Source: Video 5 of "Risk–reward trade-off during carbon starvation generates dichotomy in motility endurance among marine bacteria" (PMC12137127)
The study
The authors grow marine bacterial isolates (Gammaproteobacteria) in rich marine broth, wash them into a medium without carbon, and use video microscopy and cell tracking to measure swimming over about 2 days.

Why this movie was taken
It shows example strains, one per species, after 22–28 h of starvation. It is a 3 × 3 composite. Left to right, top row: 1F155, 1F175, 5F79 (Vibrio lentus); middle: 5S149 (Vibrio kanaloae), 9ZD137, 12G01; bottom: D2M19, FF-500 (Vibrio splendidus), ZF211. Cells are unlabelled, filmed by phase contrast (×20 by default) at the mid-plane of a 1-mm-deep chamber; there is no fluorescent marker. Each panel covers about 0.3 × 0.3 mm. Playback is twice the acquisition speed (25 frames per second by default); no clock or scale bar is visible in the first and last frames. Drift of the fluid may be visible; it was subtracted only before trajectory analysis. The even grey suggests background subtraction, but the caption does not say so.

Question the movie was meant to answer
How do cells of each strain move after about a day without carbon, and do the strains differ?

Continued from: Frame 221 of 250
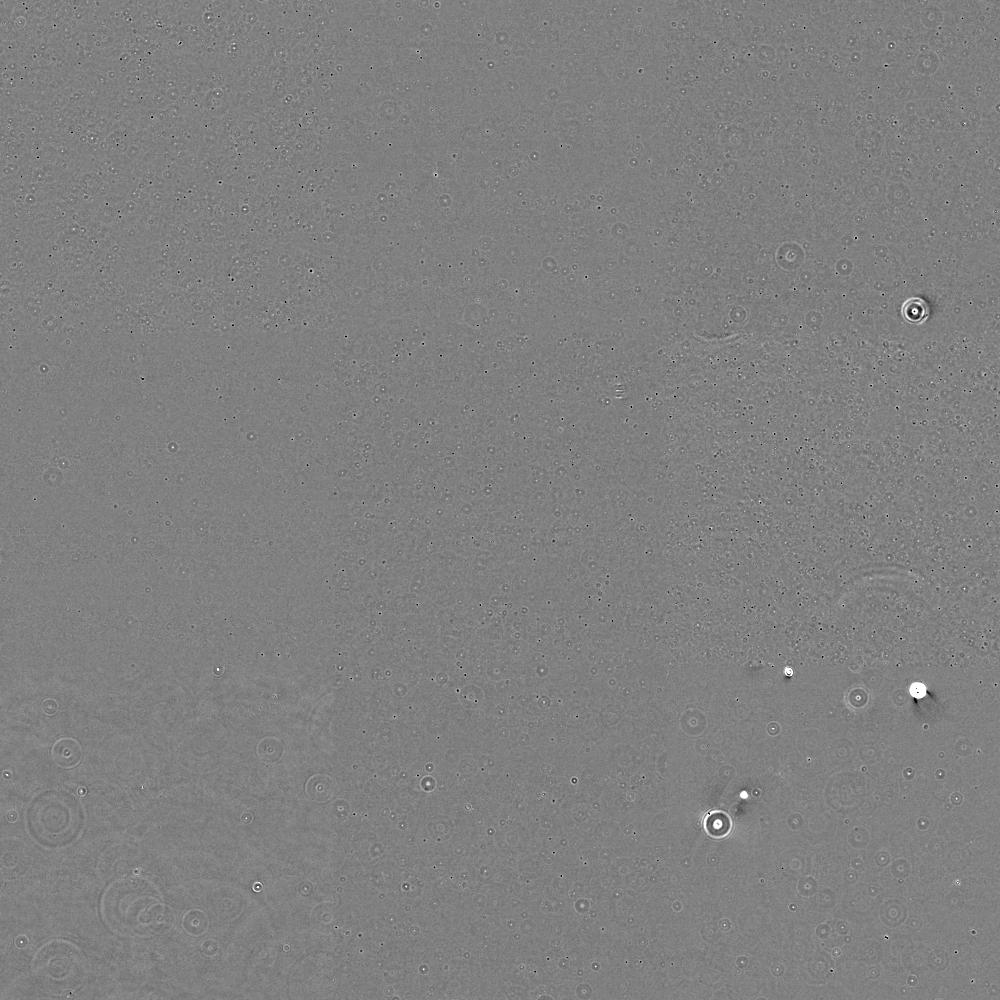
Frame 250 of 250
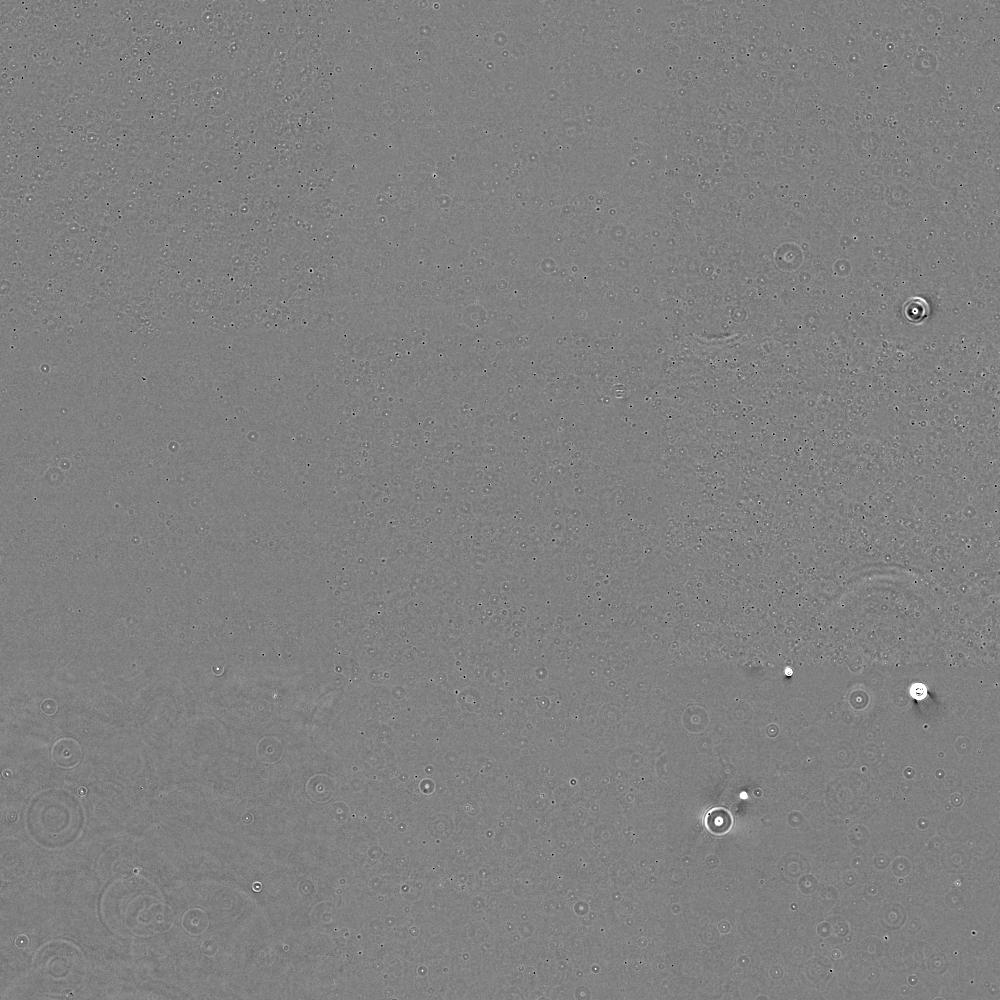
The cells that can be followed end the recording still suspended without swimming. In 9ZD137 and FF-500, chains and clusters of sharply focused cells keep their arrangement at every step over this roughly 1.2 s, where a swimmer at 40 µm/s would have covered about 46 µm. In 5S149 the distinct cells creep the same way by about 1 µm. Independently steered swimmers would not share a direction like this, so weak drift explains it better than flagellar thrust. In ZF211 the large ringed body moves about 3 µm while brighter neighbours edge the other way, again probably passive.

Over about 10 s, no cell in any strain traces a swimming path, in the crowded fields as in the sparse ones, so their motors probably give almost no thrust after a day without carbon. Whether this is regulated shutdown, a failing ion gradient or lost flagella cannot be told here; other Gammaproteobacteria, some vibrios among them, eject polar flagella when nutrients run out (PMC6424402). I see no difference in motility between strains, though a very rare swimmer, or one far out of focus, could be missed.

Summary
A swimming bacterium spends its ion gradient on turning its flagella. Without external carbon, internal reserves must sustain that gradient. In this movie, after 22–28 h of starvation, none of the several hundred in-focus cells in nine strains visibly swims over about 10 s of real time (frames 1–250, assuming 25 frames per second at acquisition). From the first second, distinct cells keep their places among neighbours, and they do so through the longer intervals at about 4.4–5.5 s, 5.9–7.1 s, 7.6–8.8 s and 8.8–10 s. A 40 µm/s swimmer would have crossed its panel in under 8 s.

What movement there is comes mainly from slow, steady drift that neighbours share, different in each panel: about 1.5 µm/s in FF-500, 1.1 µm/s in 1F175, 0.4–0.8 µm/s in 5S149, 5F79, 9ZD137 and 12G01, and 0.3 µm/s or less in 1F155 and D2M19. Over the recording, cells in 5S149 shift together by roughly 8 µm and ringed bodies in FF-500 by roughly 18–24 µm. On top of this the cells only jiggle. Their flagella probably give almost no thrust.

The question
Largely answered. The cells of these strains stay suspended, jiggling and drifting without directed swimming, and I see no difference in motility between strains. Frames 111–138, 147–178 and 189–250 support this best, with frames 1 and 250 separating shared drift from swimming. The evidence is good for most strains, including crowded 1F155 and 12G01, where an in-focus swimmer would still stand out, and weakest for D2M19, which shows few sharp cells. The paper's companion composite of other strains at the same starvation time, with the same playback, does show swimming paths, so such recordings can reveal swimmers. A very rare swimmer, or one far out of focus, could be missed. This movie has no pre-starvation recording, so it cannot show that these cells stopped swimming, or why. In other Gammaproteobacteria nutrient depletion triggers ejection of polar flagella (PMC6424402), one possible cause besides a failing ion gradient or regulated shutdown.

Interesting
First, strains differ in crowding: 1F155 and 12G01 look dense; 5S149, 1F175 and D2M19 sparse. This could reflect different loading, reductive division, death or settling. I am confident of the difference, not the cause. Counting total and live cells at several depths from the start of starvation would test it.

Second, D2M19's sharp cells drop to about a third during the recording, while its ringed and compact bodies creep only about 2–3 µm, a distance that drift and diffusion together can explain. The fading is probably made by the background subtraction: the paper describes, for another strain, a median over the whole 30 s recording, which removes objects that barely move. The nearly still fluid would then hide cells rather than the cells being absent. I am moderately sure; the unprocessed recording would settle it.

Third, ZF211's large ringed body travels roughly 25 µm while nearby bright bodies move about 5–13 µm the other way. Depth-dependent flow is most likely, because some faint out-of-focus rings elsewhere in the panel also move the same way as the body, while most sharp cells barely move. Attached cells pushing an aggregate is a less likely guess. The movement is clear, the cause uncertain. Tracer beads at several depths, a motor inhibitor and flagellar staining would test it.

